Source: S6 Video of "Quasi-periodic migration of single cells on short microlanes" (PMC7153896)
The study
The authors confine single MDA-MB-231 human breast cancer cells on short stripe-shaped fibronectin microlanes (20 µm wide), made by microcontact printing and surrounded by a cell-repellent PEG-coated surface. They film how the cells move and what happens at the lane ends, and compare this with a computer model (Cellular Potts).

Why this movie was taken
It belongs to the part that tests lanes with differently shaped ends (round, blunt, sharp, concave) of equal area. This one is a lane with sharp ends; a companion movie shows concave ends. The live cell was transfected with LifeAct-GFP mRNA; green reports the actin-binding peptide LifeAct, so brighter green means more F-actin label. Single panel, a close-up; the pattern itself is not labelled in the frames and its orientation is not stated. 61 frames; the printed clock runs from 00:00:00 to 00:20:00, read as h:min:s, so about 20 s per frame for 20 min (the paper gives 20 s to 1 min for such movies). Scale bar 10 µm.

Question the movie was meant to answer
How do the cell edge and its actin signal behave over time at a sharp-shaped lane end?

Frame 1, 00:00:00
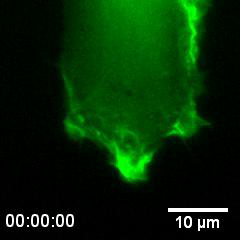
This is one end of a crawling MDA-MB-231 breast cancer cell, held to a fibronectin stripe by its adhesions because the surrounding PEG gives integrins nothing to grip. In migrating cells generally, Arp2/3-driven branched actin pushes the membrane forward as a lamellipodium, adhesions to fibronectin anchor it, and myosin contraction pulls the edge and body back. Where fibronectin runs out, protrusion loses its footing, so the shape of the lane end should influence how wide an edge the cell can sustain and whether it persists, collapses or repolarises away. The sharp end tests this by narrowing the available adhesive area.

At the start, the cell spans about 22 µm, close to the lane width, and its F-actin is concentrated in a cap about 6 µm wide at a central point, probably lodged in the tip of the pattern. Two weaker actin-rich corners flank it, and the edge between one corner and the cap curves inward, as expected of membrane under tension between anchored points. Actin is also dense along one flank, perhaps as a lateral ruffle. A faint loop behind the cap could be a dorsal ruffle or macropinocytic cup. The diffuse signal toward the cell body is probably unbound LifeAct in thicker cytoplasm. One frame cannot show whether the cap is advancing or retracting.

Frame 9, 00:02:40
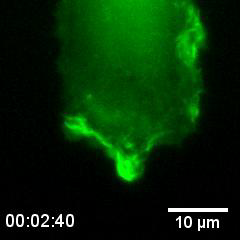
The cell is holding its front in place at the tip while rebuilding the actin around it. Over 2 min 40 s the leading point stays within about half a micrometre, yet the LifeAct-labelled folds and loops behind it rearrange from one 20 s frame to the next. Continued assembly balanced by disassembly, retrograde flow or ruffling back of unsupported membrane could explain this; a static, cross-linked plug would not. The earlier question about the cap is answered for now: it neither advances nor retracts, although it ends slightly narrower, near 5 µm.

The two shoulders diverge. One, weakly labelled at the start, gains roughly threefold F-actin signal by 00:01:40 and still holds a dense patch, joined to the tip by an inward-curving actin band, probably a contractile bundle between adhesions. The opposite corner brightens briefly at 00:00:40, then loses much of its F-actin while its membrane stays close to where it was, so protrusive activity there has probably subsided without the edge collapsing. The flank's ruffle thins to less than half by 00:02:00 and has re-formed by 00:02:40, supporting the lateral-ruffle reading.

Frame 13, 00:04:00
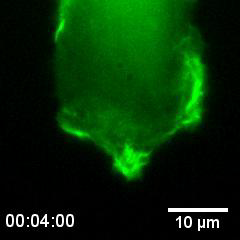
The cell is shifting actin assembly from one side of its pinned front to the other. On the flank behind the quieter shoulder, the patch farther from the tip fades while F-actin builds nearer the shoulder, until a dense band about 12 µm long runs down to it. This could be a ruffle wave travelling along the edge, or loss at one site and new assembly at another. Beside that shoulder, an actin-poor bulge of membrane pulls in by roughly 1.5 µm, mostly between 00:03:00 and 00:03:20, leaving a nearly straight edge to the tip. Poorly adhered membrane there was probably drawn taut between anchored points.

On the opposite side, the band I called a contractile bundle splits into strands and then largely fades, so it was more likely a transient ruffle or folded edge; a thin actin rim remains at its shoulder. The tip keeps its position while its folds reorganise, so the anchor holds as activity beside it moves.

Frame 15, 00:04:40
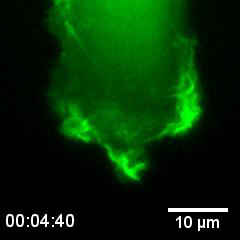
The cell has reactivated actin assembly at the shoulder that had faded, so both shoulders are now active. My earlier reading of a shift from one side to the other was at most a brief imbalance. There, the thin rim becomes branching folds by 00:04:20, then a dense patch about 5 µm across, most likely a local burst of Arp2/3-driven ruffling. On the opposite flank, the long band breaks into loops and its F-actin then concentrates at the shoulder, whose edge fills out by roughly 1 µm as the upper flank thins. A wave travelling toward the tip would fit, but so would separate assembly and loss.

The tip still reaches equally far, yet its actin opens into a cup, then becomes a lopsided band running into the edge from the reactivated shoulder. Farther back on that side, faint membrane bulges 1–2 µm beyond the old edge, and a straight actin strand extends inward beside it, perhaps a bundle or a fold. The cell is thus probing its sides while its tip stays anchored.

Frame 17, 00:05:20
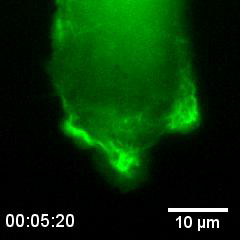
The cell keeps its tip and both shoulders in place while its F-actin gathers into these three corners. On the long-active flank the band continues to shrink toward the shoulder, ending as a patch about 5 µm across, and only a faint, inward-curving rim still joins it to the tip. The reactivated shoulder's folds collapse into a compact edge band, consistent with a ruffle folding back or closing up. Behind it, membrane draws in by about 1–2 µm along a thin actin line, probably taut between adhesions.

At the tip, a small rounded bulge and a side spike, perhaps a filopodium, appear at 00:05:00; the spike is gone 20 s later. Dense actin then sits about 1 µm farther back, while a faint halo reaches slightly beyond the old front. This may be actin-poor membrane bulging or lifting over PEG, though out-of-focus light could contribute. The straight strand noted earlier vanished within 20 s, so it was more likely a fold than a stable stress fibre.

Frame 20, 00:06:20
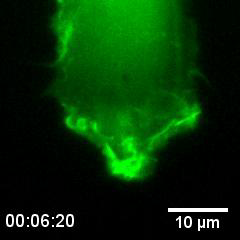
The cell keeps its tip anchored but refills it with F-actin, while the membrane around it and the ruffles beside it turn over within tens of seconds. At 00:05:40 the faint halo ahead of the tip draws back by about 1 µm as one band links the reactivated shoulder to a brief spike at the tip; by 00:06:00 the band has broken up and the halo has spread out again, only to withdraw once more by 00:06:20. Such in-and-out movement favours real actin-poor membrane over blur. The dense tip actin meanwhile widens by about 2 µm and fills most of the space the halo had covered, so the tip ends better filled but at its earlier limit.

Behind the tip, an actin ring about 2 µm wide becomes a double loop, then shrinks to a patch, and similar small loops line the reactivated shoulder at the end. These are probably ruffles folding back, or macropinocytic cups; uptake cannot be shown without a fluid marker.

On the opposite side, the shoulder's patch flattens into a linear band, and the inward-curving edge fills out by about 1–2 µm and straightens, so actin assembly probably pushed slack membrane outward. Ruffling also resumes on the flank behind the reactivated shoulder, and fine filopodium-like projections extend from both flanks.

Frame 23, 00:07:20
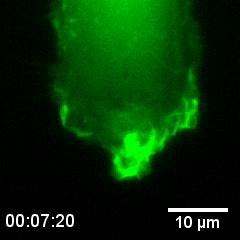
The cell is concentrating F-actin at its anchored tip, while ruffles beside it are dismantled and rebuilt. The dense tip actin spreads to about 7 µm wide by 00:06:40, then narrows but extends farther back, ending nearly 8 µm deep. The leading point gains nothing, so this is probably assembly feeding folds and rearward flow rather than advance, although stacked folds would also strengthen the LifeAct signal.

A loop opens beside the tip, toward the opposite shoulder, at 00:07:00 and is filled or folded in 20 s later, when an actin-poor pocket about 2 µm wide lies inside the tip. Both fit ruffles folding back or cup-like structures.

At the reactivated shoulder, the small loops dissolve within 20–40 s, too brief for stable bundles; by 00:07:20 only a thin rim and a small flank patch have re-formed. The ruffle farther back also fades. The opposite shoulder's linear band breaks into branching folds, with a strand running up its flank, so it too was probably a transient ruffle.

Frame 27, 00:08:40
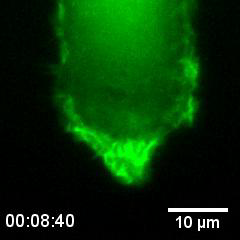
The cell extends its edge on one side of the tip and draws it in on the other, while the tip's actin spreads into a wedge. Between the reactivated shoulder and the tip, the edge still curves inward at 00:08:00. By 00:08:20 it has filled out by nearly 2 µm, and only then does a dense F-actin band, about 6 µm long, appear along it. Membrane may therefore spread first and thicken or ruffle afterwards, though weak early actin could be missed.

Toward the opposite shoulder, the branching folds thin to a strand and then fade as the edge withdraws by about 1 µm, probably because tension wins once assembly drops. That flank's long strand, sharpest at 00:07:40, breaks up within 20 s, and a ruffle-like patch forms behind the shoulder by 00:08:40.

The tip's actin-poor pocket closes and its base widens to about 9 µm, with fine ribs pointing rearward, perhaps folds or small bundles. It gains under 1 µm at most, so new actin goes mainly into breadth and folding.

Behind the front, about 14 µm from the tip, a LifeAct-excluding patch 2–3 µm across emerges by 00:08:00. It could be a vacuole, perhaps a macropinosome left by closing ruffles (most macropinosomes in macrophages form where ruffles collide, PMC8355319), or simply a thin spot in the cell; without a fluid marker this is a guess.

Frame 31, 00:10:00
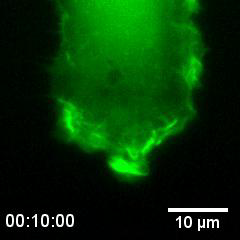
The cell dismantles part of the dense actin behind its anchored tip while the edges on both sides become active. The wedge first contracts into a compact clump with short side spikes at 00:09:00, then spreads back into a ribbed triangle. It begins to thin at 00:09:40 and loses most of the rest by 00:10:00, leaving a patch about 6 µm wide but only 3–4 µm deep, with roughly a third or more of the tip's F-actin signal gone. Net disassembly or unfolding of stacked ruffles could explain this. The leading point loses under 1 µm, so holding the tip does not require a large F-actin mass.

Toward the opposite shoulder, the withdrawn edge fills out by about 1 µm at 00:09:40, then draws back by about 1.5 µm within 20 s, leaving actin strands along it: another brief spread-and-fold. On the reactivated side, a thin taut-looking band at 00:09:40 gives way within 20 s to a diffuse bulge of about 1 µm and a dense shoulder patch, while a notch forms beside the tip. Membrane there probably spreads between still-anchored points. Whether actin freed at the tip feeds these edges cannot be told.

The LifeAct-excluding patch stretches into a short string directed rearward, and by 00:10:00 its main part is a spot about 2 µm wide some 3 µm farther from the front, with a fainter one left behind.

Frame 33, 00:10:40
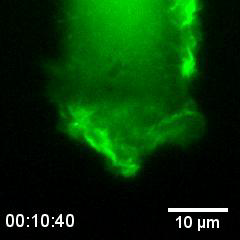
The cell pushes out an almost actin-free bulge on one side of its anchored tip while building a dense actin edge on the other. Toward the opposite shoulder, thin strands still line a nearly straight edge at 00:10:20. Within 20 s a smooth, rounded lobe about 10 µm long swells some 2.5 µm beyond it, leaving a faint actin arc near the old edge. Speed, shape and low F-actin suggest a bleb, in which pressure drives membrane off its cortex; a thin lamellipodial sheet lifting over PEG remains possible. Actin lining the lobe later would favour a bleb, though ruffling could resemble it.

On the reactivated side, the diffuse bulge becomes a dense band running from shoulder to tip and closing the notch, probably by folding back. By 00:10:40 the band has opened into a loop.

The tip's actin first breaks into folds, then shrinks to about 4 µm wide, yet its front draws back by less than 1 µm, again separating anchorage from actin mass. F-actin also condenses into patches along the flank behind the bulging shoulder.

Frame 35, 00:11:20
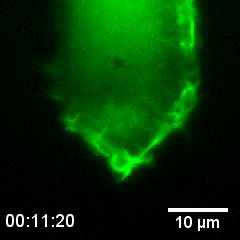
The cell pulls its actin-poor lobe back and replaces it with an F-actin-rich edge. By 00:11:00 the lobe has withdrawn by about 1.5 µm, and a bright, curved fold about 6 µm long appears at its shoulder while a fainter band runs toward the tip. By 00:11:20 the whole 2.5 µm of extension has been lost, the fold has become a mesh of small loops, and a thin, straight strand joins it to the tip, probably under tension between anchored points. Rapid recovery with new actin suits a retracting bleb, where myosin pulls in a rebuilt cortex, but I see no even actin rim around the lobe, so a thin sheet folding back as a ruffle fits at least as well.

On the reactivated side, the dense shoulder patch and loop spread into diffuse folds, then thin to a narrower band. The tip first shows a faint skirt reaching about 1 µm forward, then gathers actin into a ring about 3 µm wide with short spikes, more than doubling its weak F-actin signal, and keeps little of that reach. Actin thus now lines both sides of the pinned point.

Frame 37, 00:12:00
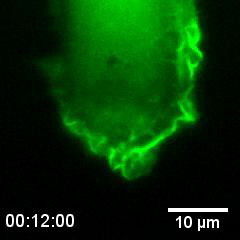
The cell repeats its spread-and-fold cycle beside the anchored tip. By 00:11:40 the mesh at the opposite shoulder has nearly lost its F-actin, and faint membrane reaches about 2 µm beyond the old edge. Twenty seconds later that membrane has drawn back, and a dense band about 10 µm long runs from a sharpened shoulder to the tip. The faint extension has an irregular outline and no even actin rim, so a thin sheet folding or contracting back fits better than a bleb. The earlier straight strand also faded or moved inward within 20 s, so it was probably a fold rather than a lasting tensioned bundle.

On the flank behind, the ruffle band extends several micrometres toward the shoulder, then breaks into loops. At the tip, dense folds open into a rounded lobe about 5–6 µm wide, thinly rimmed on one side, perhaps a small bleb or cup. The tip shifts about 1 µm sideways without advancing. The reactivated side thins into small folds.

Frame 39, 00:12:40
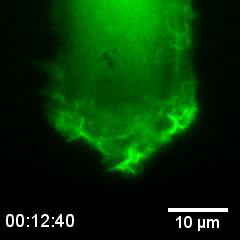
The cell extends the spread-and-fold cycle to both sides of its anchored tip, with the two edges out of step. On the reactivated side, the small folds become a dense, nearly straight F-actin band about 11–12 µm long from shoulder to tip by 00:12:20, probably an edge folding back or drawn taut. Within 20 s, diffuse membrane swells about 2 µm beyond that shoulder, while part of the band remains inside as a branched strand.

On the opposite side, the earlier band breaks as the edge near the shoulder fills out by roughly 2 µm. F-actin then gathers there in a loop-rich patch, again fitting spreading followed by ruffling. The ruffle along the flank behind thins almost to nothing, and its edge withdraws by about 1–2 µm, suggesting that assembly stopped there.

The rounded tip lobe collapses into a sharp point, then a branched clump. Without a uniform actin rim, a closing cup or fold fits better than a bleb. The tip loses under 1 µm.

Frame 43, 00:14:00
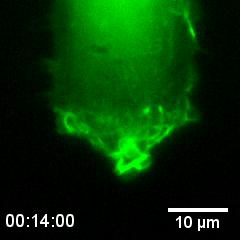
The cell draws both sides of its front inward, then gathers most of its F-actin at the anchored tip. The swelling at the reactivated shoulder retracts by about 1.5 µm before 00:13:00, leaving a dense patch and a straight band toward the tip, another spread-and-fold cycle. Both are disassembled by 00:13:40 as diffuse membrane swells there again by about 1.5 µm, and a 2 µm loop follows at the shoulder 20 s later, so the cycle repeats within a minute. On the opposite side, membrane fills out slightly at 00:13:00, F-actin lines it in patches, and by 00:14:00 a thinner, inward-curving edge remains about 1.5 µm farther in, as expected if tension wins when protrusion weakens.

The tip expands from a clump about 3 µm wide into an open, cup-like fold about 6 µm wide, with rearward strands on the way. Its front gains under 1 µm, so assembly there again builds folds rather than advance.

On the flank behind the opposite shoulder, where the ruffle had faded, a thin strand enters view and reaches about 5 µm, perhaps a tensioned bundle or folded edge. Small F-actin spots behind the front last no more than one frame each, arguing against stable adhesion-linked structures.

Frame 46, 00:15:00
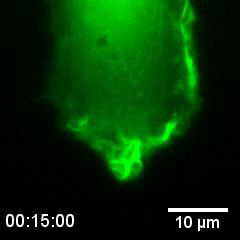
The cell restarts F-actin ruffling along the flank behind the opposite shoulder and spreads the edge between that shoulder and its anchored tip. The flank's thin strand lengthens by 00:14:20, breaks into patches and a U-shaped loop, then becomes a band about 12 µm long. That remodelling favours a lateral ruffle over the tensioned bundle I suggested.

Nearby, a hooked fold forms at the shoulder as the strands leading to the tip disappear and the edge draws in by about 1 µm. By 00:14:40 actin-poor membrane fills the edge by about 1.5–2 µm, and only then does a dense band about 5 µm long appear there, again spreading before folding or new assembly.

The tip's cup fills into a dense clump by 00:14:40, then reopens around pockets about 1.5–2 µm wide, gaining under 1 µm. At the reactivated shoulder the loop becomes a compact, then weaker, patch, but the membrane edge there draws in by only about 1 µm, so actin is lost faster than the edge retreats.

One short actin rod behind the front lasts two frames, so not every spot there is single-frame, but it too vanishes.

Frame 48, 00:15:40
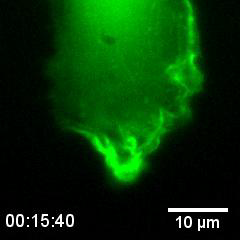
The cell swells thin membrane past its anchored tip, then refills that space with F-actin, so the spread-and-fold cycle seen beside the tip now runs at the tip itself. By 00:15:20 dense actin has drawn back 2–3 µm, leaving a faint, rounded skirt that reaches about 1 µm past the old front. Twenty seconds later a thick U-shaped band lines the tip near the old limit, with only a dim fringe beyond it. This is probably a poorly supported sheet folding back or reassembling its actin; a small bleb is possible, and neither yields lasting advance.

At the reactivated shoulder, the actin patch disappears and the edge draws in by about 1 µm along a thin strand. The strand then thickens toward the tip, joining the U.

On the opposite side, the dense band opens into an elongated loop, then frays into fine strands. The flank band behind breaks up, and one dense segment unfolds into a looped patch reaching about 5 µm inward, as expected of a ruffle folding over.

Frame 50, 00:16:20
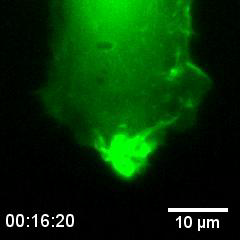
The cell spreads actin-poor membrane at both shoulders while packing F-actin into its anchored tip, so the two sides, out of step earlier, now extend together. By 00:16:00 the tip's U has become a mesh around a pocket about 2 µm wide, with side spikes. Twenty seconds later it is a nearly filled clump 7–8 µm wide and deep, probably from folding plus new assembly, while the leading point draws back by about 1 µm to where it was before the skirt spread. Packing actin into the tip thus comes with loss of reach, not advance.

On the reactivated side, the taut-looking strand disappears first; the edge then fills out, and a pointed shoulder reaches about 2 µm farther. Toward the opposite shoulder, membrane spreads 1–2 µm past the old edge, leaving a strand inside it. Its angular outline, with one thin actin-lined side, fits a sheet stretched between anchored points better than a rounded bleb.

On the flank behind, the actin band splits into strands, then fragments, and the looped patch shrinks to a spot, consistent with a ruffle being dismantled; the edge there draws in by about 2 µm.

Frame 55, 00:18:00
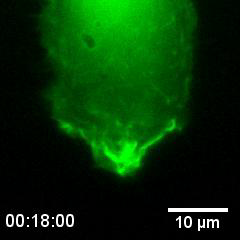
The cell turns its spread shoulders into F-actin-rich edges and disassembles part of the dense clump at its anchored tip. On the reactivated side, the pointed shoulder draws in by about 1–1.5 µm, while the inward-curving edge between it and the tip fills out by about 2 µm; an actin band lines that edge from the tip outward and by 00:17:00 ends in a new corner several micrometres nearer the tip. The shoulder has thus been rebuilt closer to the tip rather than simply pulled back. The band broadens into a sheet-like fold, then thins to a shoulder patch and weak rim. The opposite side's angular sheet draws in by about 2 µm and gains an actin-lined edge by 00:17:00. That edge fades, then a thin, straight band re-forms by 00:18:00, perhaps under tension.

At the tip, the clump splits into an inner mass and a V-shaped front, losing roughly a third of its signal. By 00:17:40 it surrounds a pocket, with an actin-poor skirt about 2 µm deep ahead; F-actin re-enters that space 20 s later. This repeats the tip's spread-and-refill cycle, again without net advance. Far behind the front, actin-poor edges on both flanks bulge outward by about 1–2 µm.

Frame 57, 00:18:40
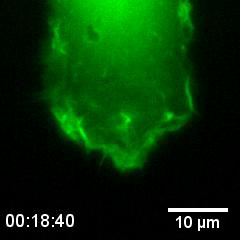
The cell disassembles most of the dense F-actin at its anchored tip and, with it, gives up about 1 µm of reach there, while the spread-and-fold cycle runs on both shoulders and both flanks. By 00:18:20 the tip clump has loosened into small folds and its front is still in place; 20 s later it is a weakly labelled lobe about 5 µm wide whose front sits roughly 1 µm farther back. Dimmer label makes the edge look slightly shorter, but the step is similar when judged against the lobe's own brightness. The anchor therefore survives the loss of actin mass only in part. A patch about 8 µm behind the tip is left isolated, probably a remnant of a ruffle.

On the reactivated side, actin-poor membrane first fills out by about 1.5 µm, then draws back partway as a dense patch and strand form at the shoulder. The opposite edge also bulges by 1–2 µm, then curves inward between thin strands. Its shoulder sharpens beside a straight flank strand about 5 µm long that persists for two frames, perhaps a tensioned edge.

Farther back, the flank bulges retract by 00:18:20, by about 2 µm on the reactivated side and 1 µm on the other, and gain F-actin patches. Such near-synchrony is compatible with shared tension or contractility, though neither is measured.

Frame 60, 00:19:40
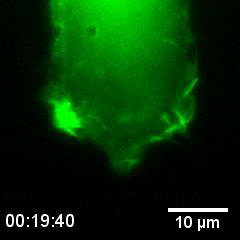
The cell now holds most of its peripheral F-actin at the reactivated shoulder, while its tip is almost emptied of it yet retreats no further. At that shoulder a curved band forms by 00:19:00, splits into two parallel folds 20 s later and merges into a very dense clump about 5 × 6 µm. Stacked or closing ruffles plus local assembly would fit; the signal looks saturated, so the amount of new actin cannot be judged. Beside it, the edge toward the tip draws in by about 1–2 µm, as expected where tension outweighs weak protrusion.

The tip's last strand fades after 00:19:00, leaving a faint lobe about 5 µm wide whose front does not retract. The isolated patch behind it shrinks away within a minute, supporting a ruffle remnant.

At the opposite shoulder, the flank strand is gone by 00:19:00, so a lasting tensioned edge now looks unlikely. Actin-poor membrane then rounds out by about 1.5–2 µm, and by 00:19:40 crossing strands line it, another spread-then-fold sequence.

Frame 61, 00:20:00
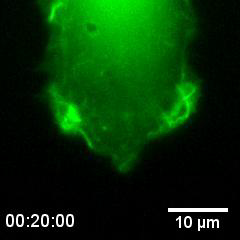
The cell loosens the dense F-actin at its reactivated shoulder and folds the opposite one into a ruffle, without further moving its tip. The clump shrinks to a bright core about 3 µm across within a weaker mesh. That fast loss of signal fits unfolding or disassembly of stacked ruffles rather than a cross-linked plug. Beside it, the edge toward the tip fills out by about 1–1.5 µm, reversing its recent retraction, with a thin actin strand about 3 µm long leading from the clump.

At the opposite shoulder, the crossing strands become a looped mesh about 8 µm long around a small pocket, completing another spread-then-fold sequence, while the flank behind draws in by about 1–1.5 µm. A short actin band also appears farther back on the reactivated side.

The tip lobe narrows slightly and stays weakly labelled. Over 20 min, then, the sharp end kept a pointed front, probably through adhesion: skirts reached about 1 µm beyond the starting limit and fell back, and the tip ends about 2 µm behind it. Meanwhile the thick cytoplasm behind the front brightened by about 60% and its edge crept about 5 µm toward the tip, so the cell body probably kept advancing or thickening behind a front that could not.

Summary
The cell holds a three-cornered front, a tip and two shoulders, probably anchored by adhesions to fibronectin, while F-actin and membrane between these points keep turning over. At 00:00:00 LifeAct is densest in the tip, with weaker shoulders and one strong flank ruffle. Actin then shifts among corners and flanks within tens of seconds: the first shoulder fades and reactivates by 00:04:40, the tip clump peaks near 00:08:00, is weak by 00:11:00 and re-forms by 00:15:40. Actin-poor membrane repeatedly spreads, usually by 1–2.5 µm, and is then replaced by folded, F-actin-rich edge, as with the lobe at 00:10:40–00:11:20 and the tip skirt at 00:15:20–00:15:40. Assembly therefore probably feeds ruffles rather than advance, with tension or contraction drawing edges in. Between 00:18:20 and 00:18:40 the tip loses most of its dense actin and steps back about 1 µm, ending about 2 µm behind its start, and the shoulders take over. Two slower trends run beneath this: the thick cytoplasm behind the front brightens by about 60% and its edge moves about 5 µm toward the tip, as if the cell body were still advancing or thickening; and the flank on the reactivated side moves outward by about 3 µm while the other moves in by about 1 µm. Part of the sideways shift could be stage drift.

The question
The movie answers it partly. At this end the cell keeps a pointed front for 20 min without net advance, full collapse or repolarisation. Tip F-actin exceeds that of either shoulder in nearly all frames up to 00:18:20, often with actin-lined edges running to the shoulders (00:11:20). By 00:20:00 the tip is weak and slightly withdrawn, so tip enrichment is not permanent. Whether this begins a retraction is unknown, because the movie stops. The companion movie of a concave end differs: a continuous actin rim gives way to an inward-curving edge, with actin kept at two corners. Fibroblasts on square islands also favour corners for lamellipodia, which needs paxillin (PMC3237434). With one cell per shape and no visible pattern, the movies cannot show that sharpness causes this behaviour.

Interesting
1. Actin-poor membrane often spreads before dense F-actin appears (00:08:20, 00:10:40, 00:14:40, 00:15:20). This could be thin-sheet spreading then folding, or blebbing. The order is fairly sure, the mechanism uncertain. Image a membrane dye with LifeAct at 1–2 s intervals and inhibit Arp2/3 or myosin.

2. The tip partly outlasts its actin mass. From 00:09:00 to 00:11:00 it loses about two thirds of its F-actin signal yet its limit stays within about 1.5 µm and recovers; at 00:18:40 the loss comes with a 1 µm retreat, after which the front holds while the signal falls further. Adhesion probably holds most of the reach and dense actin some of it. I am moderately sure. Co-image paxillin and labelled fibronectin, and apply integrin-blocking antibody.

3. A LifeAct-excluding patch emerges behind the front by 00:08:00, distinct from smaller spots present from the start. From 00:10:00 its main part moves about 9 µm rearward and sideways in 10 min, roughly 0.9 µm/min, opposite to the advancing cell-body signal. It may be a vacuole or macropinosome carried by rearward flow; steady motor transport is usually much faster. The movement is fairly sure, its link to the first patch less so because it stretches and splits, and the identity a guess. Add fluorescent dextran and a nuclear label, and perturb myosin or microtubules.

